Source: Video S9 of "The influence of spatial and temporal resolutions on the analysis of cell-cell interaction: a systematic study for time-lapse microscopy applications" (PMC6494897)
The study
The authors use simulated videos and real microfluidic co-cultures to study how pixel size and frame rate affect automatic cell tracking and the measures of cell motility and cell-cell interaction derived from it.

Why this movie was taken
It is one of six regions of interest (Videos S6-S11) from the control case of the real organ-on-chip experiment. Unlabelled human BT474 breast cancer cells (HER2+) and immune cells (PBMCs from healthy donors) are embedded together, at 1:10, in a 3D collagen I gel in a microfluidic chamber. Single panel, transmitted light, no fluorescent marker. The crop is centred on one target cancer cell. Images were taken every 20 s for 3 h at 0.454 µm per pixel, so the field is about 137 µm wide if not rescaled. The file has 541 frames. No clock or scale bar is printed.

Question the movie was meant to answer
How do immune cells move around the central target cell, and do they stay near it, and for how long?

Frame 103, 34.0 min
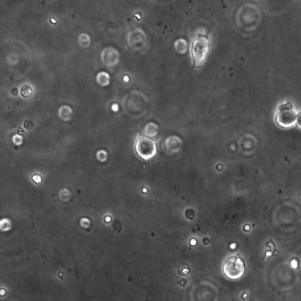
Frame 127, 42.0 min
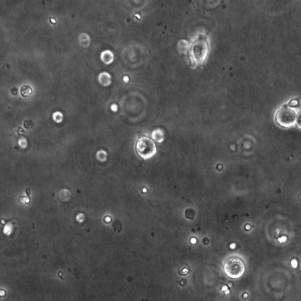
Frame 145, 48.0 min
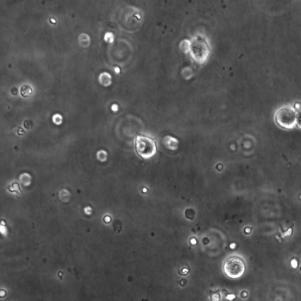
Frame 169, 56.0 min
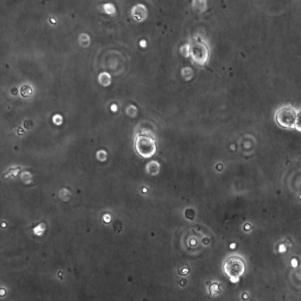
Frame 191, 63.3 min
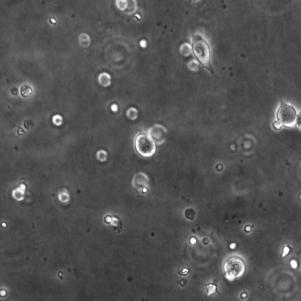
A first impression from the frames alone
A PBMC-derived body sits sharp and stationary inside the target for about 16 min, then leaves as an intact round cell. Seen: two PBMCs merge at the target. One distinct PBMC remains outside, while a bright curved body appears inside the target outline. It pokes out of the far border at about 38-39 min, stays fixed until about 51 min, and a round PBMC emerges at about 53 min. The notes favour crawling above or below. Two features make that less secure: the body is about as sharp as the target, and it fits wholly within an outline that does not obviously widen, whereas other PBMCs at different depths here form broad rings. Known: lymphocytes, including NK cells, can enter other cells transiently (emperipolesis, heterotypic cell-in-cell). Inference: deep indentation of the target, temporary internalisation with exit, or tight surface crawling all remain possible.

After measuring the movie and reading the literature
Immune cell pauses over cancer cell, then leaves
In one event, a blood immune cell crosses the image of a breast cancer cell in under two minutes, pokes out on the far side, comes back, sits within its outline for about 13 minutes and leaves intact; crawling and pausing on the surface is the likeliest reading, but one focal plane cannot prove it.

Untested and untestable here: whether the immune cell was above, below or inside the cancer cell. There are no optical sections, and this is one event.

What is seen is solid. Two PBMCs meet at the target by 36 min. From 37.3 min one remains outside while a bright ring lies inside the outline. At 53 min a round cell emerges through the top and can be followed to a resting place nearby. Number is conserved, frames do not repeat, and a fixed dot does not drift. The body is a cell, not an organelle.

The first reader's timeline needs correction. The cell did not enter and stay for 16 minutes. It crossed the whole silhouette in about 1.3-1.7 minutes, and by frame 117 lay almost entirely beyond the far border, with the target's interior back to baseline. Only then did it come back and sit just inside that border for about 13 minutes, its ring centre fixed to about a pixel. It left within about 40 seconds.

That sequence favours crawling on the surface (inference, about 80%). Going through a living cell at crawling speed and out of the far side without trace is hard to credit. The outline did not widen: 236-248 px2 during the stay, 284 before, 258 after, though the fit is imperfect and height is invisible.

Two measurements point the other way. The body is more compact than the one sharp free PBMC measured, and sharper within the outline than after it left. With no numerical aperture reported, focus decides nothing, and a deep pocket during the arrest remains possible.

Overlap is not peculiar to this event. It recurs on the same target at 75-82 min, where the cell returned on the side it came from, on another cancer cell in this movie, and in 2 of 5 other movies, one only at the edge. The traverse followed by a 13 minute arrest was seen once only.

Pauses at targets are well described for NK cells in collagen. Internalisation and release are documented too, but in proven inclusions, often in vacuoles and over hours; telling inside from outside needed confocal sections.

The source paper does not discuss the event in the parts read, Figure 6 included. Its supplement says immune cells inside the target were deliberately not detected, so such contacts may be lost or bridged when interaction time is measured (inference, not tested). That caveat is the most useful outcome; the biology is probably ordinary.

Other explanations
1. Deep indentation or partial cup during the arrest (about 12%). For: fixed position, compact ring, sharp focus. Against: no bulge; 40 s exit. Not excluded.
2. True temporary internalisation with exit, emperipolesis (about 5%). For: known for immune cells with carcinoma hosts including breast MCF-7; compact, sharp body. Against: the traverse and far-side emergence before the arrest; no clear vacuole space; rapid exit; no widening (a rough volume estimate, inference, predicts about +8% area; measured about -13 to -17% versus before and -4 to -9% versus after). The area test is weak: height changes are invisible and the fit is confused by the body's ring.
3. Unrelated cell at another depth without contact (about 2%). Against: it arrests where it had just interacted and is well focused.
4. Internal organelle, target refocusing or video artefact (about 1%). Against: the PBMC is seen going in and out, the count is conserved, no drift or repeats.

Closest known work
Nearest: PMC6650390 (opened): NK cells and targets in 3D collagen; stop-and-go migration, mean speed 3.2±1.7 µm/min, mean contact 47.9±49.5 min, many contacts non-killing. Same: transient arrest at a target, then departure. Differs: confocal, K562 targets, no silhouette overlap in the passages read. What is left as new: only this instance with PBMC and BT474 cells; no new process.
PMC4011687 (opened): cytotoxic T cells attach to keratinocytes, including transient attachments without peptide. Differs: mouse, 2D.
PMC3610684 (opened): immune cells inside carcinoma cells; NK mitosis inside a host filmed for 60 min. Differs: labelled, proven inside, 4 h co-culture.
PMC3824662 (opened): NK cells in tumour cells, in vacuoles; says internalised cells may be released intact though most die. Differs: vacuole, hours.
PMC9016064 (opened): NK entry usually kills the host. Differs: here the target is still present at 180 min.
PMC5321563 (opened): lymphocytes crawl inside liver endothelium; confocal showed what phase contrast could not.
PMC5624876 (entosis stages in MCF7 and A431; listed in a check, not opened).

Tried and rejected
Outline fit centred at (146,153): off-centre, redone at (145.5,147). Automatic ring tracking of free PBMCs failed by locking onto neighbours; only the fixed body and one sharp free cell are used. The overlap detector finds the known event (113-115, 119-160), but its S8 peaks, the later S13 peaks and the S6 peak are target motion, shape change or edge contact on inspection. Which of the two PBMCs went in was not resolved, because they overlap at frames 109-112. A pale spot in the target after exit (frames 172-254) was not identified. Focus comparison did not favour the preferred reading. Not testable: depth order, membrane enclosure, the authors' own tracks.

